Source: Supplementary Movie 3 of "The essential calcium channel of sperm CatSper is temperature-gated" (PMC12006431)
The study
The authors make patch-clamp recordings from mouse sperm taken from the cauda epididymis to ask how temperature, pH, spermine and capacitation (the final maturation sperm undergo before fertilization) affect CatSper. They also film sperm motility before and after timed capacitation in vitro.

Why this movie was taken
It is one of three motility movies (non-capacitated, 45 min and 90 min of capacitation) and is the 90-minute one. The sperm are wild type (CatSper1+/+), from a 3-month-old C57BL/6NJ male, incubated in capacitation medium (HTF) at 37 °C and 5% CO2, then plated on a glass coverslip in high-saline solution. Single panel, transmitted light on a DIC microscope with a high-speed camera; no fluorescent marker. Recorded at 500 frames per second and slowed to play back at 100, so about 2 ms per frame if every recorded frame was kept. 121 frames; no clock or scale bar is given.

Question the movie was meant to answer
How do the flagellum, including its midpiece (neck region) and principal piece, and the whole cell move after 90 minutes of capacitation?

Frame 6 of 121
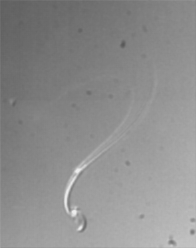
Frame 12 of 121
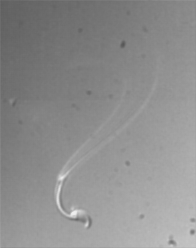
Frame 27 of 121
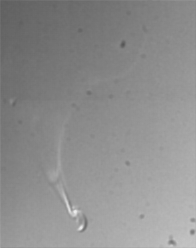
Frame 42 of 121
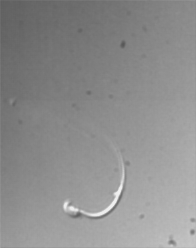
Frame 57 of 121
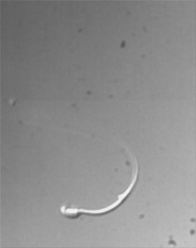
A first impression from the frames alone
The separated strand seems to lead the main tail in the beat, not trail it. Seen: in frames 12-21 and 76-86 the hook-facing strand lies ahead in the direction the near tail is sweeping. Its path in frame 21 is close to the main trace about four frames later, in frame 25. In frames 96-100 wisps already lie where the pro-hook curve later forms. This revises note 5, which said strands trail, and the summary's claim that the main tail never occupies their positions. Established: at this scale viscous drag dominates, so a limp passive strand should usually lag. Inference: the strand may keep working dyneins and beat with a phase lead, or shear from the midpiece bend may swing it passively. The first case would mean that part of a split mammalian axoneme can oscillate while still sharing a base.

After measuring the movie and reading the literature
Split sperm tail: one strand swings faster, further
In the one mouse sperm filmed with its tail split lengthwise, the loose strand starts its hook-ward swing at about the same time as the main tail in both beats seen, but moves roughly twice as fast and goes further, so it looks ahead without clearly beating earlier.

The test that the claim most needs, an earlier start of the swing in the loose strand, did not support it, and the test of cause, blocking ATP or dynein, cannot be done on a movie.

What is seen is a split tail in one sperm. Beyond the annulus, where the midpiece ends, two strands and finer filaments diverge while head and midpiece stay single. Frame mixing is excluded. Neither other movie shows a clear case.

In both pro-hook sweeps the hook-side strand lies ahead. It holds angles that the main strand reaches about 9-25 ms later. Its path in frame 20 resembles the main path in frame 25; the cited frame 21 has no good match.

Lying ahead is not the same as beating earlier. My first timing was partly set by limits on the tracker, so I withdrew it and tracked again without limits. The two strands then speed up together in cycle 1 (difference -0.2 to +0.2 frame), and the loose strand is 0.5-1.5 frames late in the reliable tracks of cycle 2. One image row in cycle 1 shows about a one-frame lead in raw peaks, so a very small lead remains possible. The clear difference is speed: about twice, range 1.3-3.6. On the return the wisps trail, so the frames 96-100 claim fails.

Could the strand merely be swung by its base? I drove a simulated limp filament with the measured annulus motion. Over a hundredfold range of stiffness it turned between -6 and +3 degrees while the real strand turned 36 and 39. Simple swinging is therefore unlikely. The model leaves out push and pull from the midpiece, built-in curvature and flow from the main strand, so passive release remains open beside dynein activity in the strand. Which doublets are involved is unknown.

The paper prints a forked tail in Supplementary Fig. 5c, but its legend names only the droplet and midpiece bend; the passages read do not discuss splitting. The nearest paper opened, Ishijima 2016, shows extracted bull sperm separating into three strands that move with the beat. What remains new is the faster strand in a sperm not treated with detergent, at full beat rate.

Limits: one damaged cell, two sweeps, hand-read annulus positions, projected angles. Such a cell is a poor example of normal 90-minute hyperactivation (inference). Deciding test: the same tracing in several split cells, with and without ATP or dynein block.

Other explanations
1. Independent active strand with a true phase lead. For: ahead in position; about 1 frame earlier on row 100 in cycle 1. Against: onset difference -0.2 to +0.2 frame in cycle 1 and 0.5-1.5 late in cycle 2 in reliable tracks. Probability 0.1.
2. Active strand switching with the tail but less restrained. For: snap that base motion does not reproduce. Against: no inhibitor test. Probability 0.4.
3. Passive strand pushed or released by shear from the midpiece bend. For: inner, chord-like path in frames 8-19, then a one-sided bow. Against: the bow (36 px sagitta on a 162 px chord) seems to need more slack than about a micron of shear would give (estimate); not modelled. Probability 0.3.
4. Passive strand simply swung by the base or carried by flow from the main tail. Base swing was modelled and fails; flow coupling was not modelled. Probability 0.12.
5. Split unreal (frame mixing or a second tail). Against: checks and the shared moving annulus. Probability 0.05.
Out-of-plane turning may exaggerate angles under any of these.

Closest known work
Nearest: PMC4749303 (Ishijima 2016, opened). Demembranated bull sperm whose doublet/outer-dense-fibre bundles slide out and back in step with the beat; flagella separate into three strands, attributed to the partition by doublets 3 and 8. Same: lengthwise strands of mammalian sperm moving cyclically with the beat. Differs: detergent-extracted, loops at the midpiece, beats shown at 0.18-1.2 Hz. Left as new: in 1 cell not treated with detergent, a principal-piece split with a strand that swings faster than the main tail at about 7-8 Hz.
PMC10310797 (opened): elastase-split sea urchin bundles of 3-6 doublets still generate force in an optical trap.
PMC8048621 (opened): review; its reference list includes splitting work (Satir & Matsuoka 1989; Brokaw 2014), not read.
PMC9232216 (abstract only): dynein-microtubule complexes oscillate.
Aoyama & Kamiya on split Chlamydomonas axonemes: recalled; a title search did not return it.

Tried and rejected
Onsets and speeds in a check: withdrawn, because bounds in a check imposed the main strand's slope; replaced by a check. Row-100 tracks in a check failed in both cycles. Bow tracing in frames 23-24 jumped to the main strand. Growth of visible strand length (144 to 187 px, frames 17-22) as extrusion: far too fast for sliding, and a fainter cap lies beyond. Movie 1 faint lines as a second split cell. Gain-2 view saturated.

